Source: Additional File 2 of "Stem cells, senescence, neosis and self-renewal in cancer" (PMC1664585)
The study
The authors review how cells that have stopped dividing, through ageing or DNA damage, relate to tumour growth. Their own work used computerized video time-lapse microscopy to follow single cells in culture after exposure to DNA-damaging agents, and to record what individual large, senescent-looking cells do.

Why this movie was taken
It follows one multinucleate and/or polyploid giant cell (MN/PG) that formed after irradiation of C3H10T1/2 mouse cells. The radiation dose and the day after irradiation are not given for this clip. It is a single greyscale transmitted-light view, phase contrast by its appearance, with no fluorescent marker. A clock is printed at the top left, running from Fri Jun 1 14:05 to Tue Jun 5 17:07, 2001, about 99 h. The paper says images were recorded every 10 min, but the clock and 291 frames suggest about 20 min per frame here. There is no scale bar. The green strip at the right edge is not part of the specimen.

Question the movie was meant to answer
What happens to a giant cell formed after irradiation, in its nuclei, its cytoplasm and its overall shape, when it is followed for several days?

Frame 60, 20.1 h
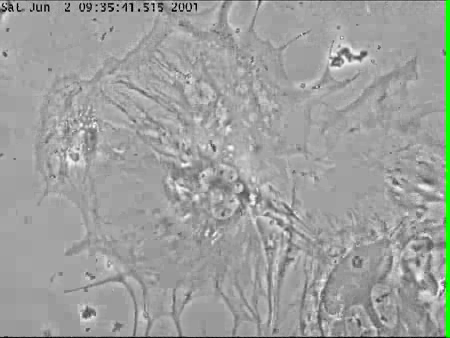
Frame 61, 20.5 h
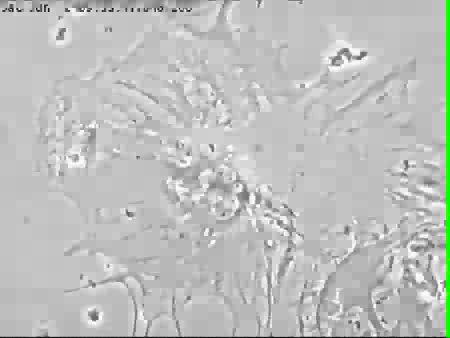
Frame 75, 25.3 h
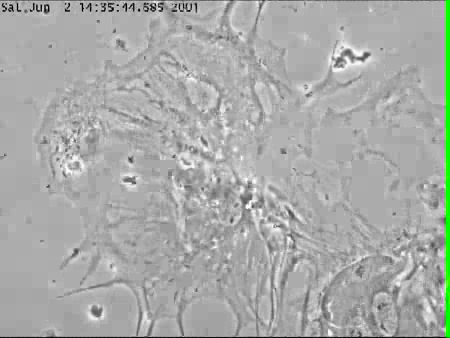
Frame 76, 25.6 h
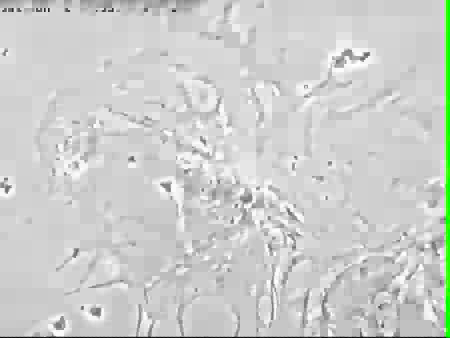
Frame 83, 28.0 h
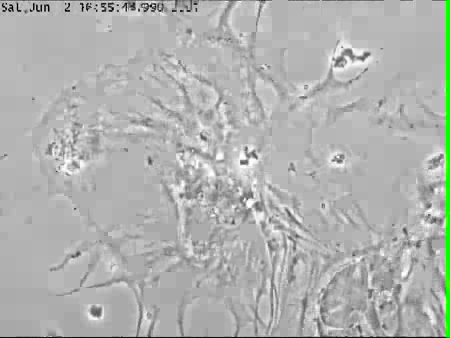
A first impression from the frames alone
Nuclear profiles consolidate from a rosette around a dark hub to a curved pair to one round cluster without mitosis. At about 16-20 h several outlined profiles ring a darker granular hub. From about 41 to 74 h two curved profiles face each other across granular cytoplasm, with their strongest outlines on the outer sides. By 84.7 h they form a compact, nearly round cluster with many dark spots. The hub may be a shared centrosome, Golgi or lysosome centre, which in other multinucleate cells can organise nuclei. A lobed or ring-shaped single nucleus whose opening closes would look similar, as would nuclei sliding over one another. Closure of a ring-shaped nucleus, or interphase fusion of nuclei, would be unusual. The frames show consolidation of outlines, not envelope fusion.

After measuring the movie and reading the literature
Giant cell's paired nuclei turn, then nestle together
In one irradiated giant mouse cell, two main nuclear outlines (plus a small third one) swing round by about a fifth of a turn and later, as a bright vacuole-like body beside them vanishes, slide side by side so that they look like one round cluster, with no shrinkage of the group and no sign of mitosis in the frames sampled, but without a marker to prove they stay separate.

Limits first: this is one cell in one movie, in phase contrast, with no DNA, envelope or centrosome marker. Whether the nuclear envelopes stay separate, and what moves the nuclei, cannot be tested here.

The first reader saw nuclear outlines go from a rosette, to two facing curves, to one round cluster without mitosis. All three appearances are there. At frames 30-66 an arched upper profile, a rounder lower nucleus and a small bright-rimmed body surround a dark hub. At 120-217 two curved profiles face one another. At 249-256 their outer rims nearly draw a circle.

But the group does not get smaller. Its span was 51-60 px in 22 of 22 hand-read frames, and a separate radial search gave 50.5-56 px in 15 of 15 frames, with little change in roundness. The first change of appearance is largely a turn: the line joining the two main profiles swings from 89 to about 15 degrees between frames 52 and 138. Identity through poor frames 75-90 is inferred.

The second change is a slide. A large phase-bright body, probably a vacuole, is present at frame 243 and gone by 245-246. From then to frame 270 the right nucleus's rim moves 17 px up and the left one's 9 px. This is the right rim's largest upward move in any 26-frame window from frame 132, and cytoplasm below, left and right did not share it.

Three results go against a neat story. Only 1 of 2 large shrinkages of the bright body went with a slide; the partial one at 168-184 did not. The upper-right cell edge was retracting at the same time, so one contraction might explain both. And after the slide the left nucleus shows a nearly closed outline in only 4 of 8 averaged views, the right one's inner edge in none, although the right one was a closed oval at 246. Fusion or a thin bridge is unlikely, not excluded.

In Additional File 1, a second irradiated cell of this line also shows two touching nuclei that look like one mass when crowded.

The source paper captions the clip as neotic catastrophe and says nothing of this in the passages read; its only figure is a scheme. Central gathering of nuclei in irradiated giant cells is published (PMC8334289). What is left is a turn and one timed slide in one cell: ordinary re-packing is the likeliest reading, and the vacuole link is a weak lead.

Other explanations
1) One lobed, ring or horseshoe nucleus: about 17%. For: arched upper profile; rims seem to run on at frames 93-97; right inner edge unclear in 8 of 8 late averages. Against: the lower nucleus is an oval of its own at 52-70 and at 246, the left one at 262-274. A thin bridge would be invisible.
2) Interphase fusion after frame 246: about 7%. For: inner boundaries unclear at 249-258 and 280. Against: span does not fall; left outline is nearly closed in 4 of 8 averages, after the 'round' stage. Not excluded.
3) Focus, codec or recording gap creating the whole sequence: about 4%. Inner detail at 219 is affected; the slide at 236-270 crosses no large refresh jump.
Not exclusive of the above: whole-cell retraction driving the final packing, about 40%. For: upper-right edge moved 17 px left by 270. Against: neighbouring cytoplasm below, left and right did not move up. A central hub (centrosome, Golgi, lysosomes) holding the nuclei together: cannot tell; the hub is indistinct after about frame 100 while the span stays the same, and there is no marker.

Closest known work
Nearest: PMC8334289 (opened, passages): irradiated 4T1 giant cells with multiple or giant nuclei gathered in the cell centre and micronuclei around them, with time-lapse every 2 h. Same: central nuclear gathering. Left as new: only the turn and the timed slide in one cell, which the passages read do not describe.
PMC5177773 (opened, passages): live H2B/tubulin imaging of paclitaxel-induced giant cells; multinucleate cells bud off nuclei, nuclear size rises. Same: live giant-cell nuclei. Differs: budding and fragmentation, not packing.
PMC11394378 (opened, passages): review of amitosis; polyploid nuclei fragment, the opposite direction.
PMC7084716 (opened, passages): heterokaryon merging needs proliferation and resolution of nuclear membranes.
PMC9865596: search result only. From memory, untested: interphase nuclear rotation is long known; my searches found nothing relevant.

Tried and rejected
Threshold area of the bright body was too noisy. The a check kymograph is laid out on the hand readings, so it is not counted as an independent test of span; the radial search is used instead. Shared drift and regional cytoplasm motion were tested. The causal claim was lowered after the frame 168-184 shrinkage showed no slide (1 of 2) and the cell edge proved to be retracting at the same time. My earlier 'separate outlines' claim was narrowed to the left nucleus in 4 of 8 averages. Literature searches on rotation, vacuole displacement and interphase fusion gave no direct match; the budget is spent.

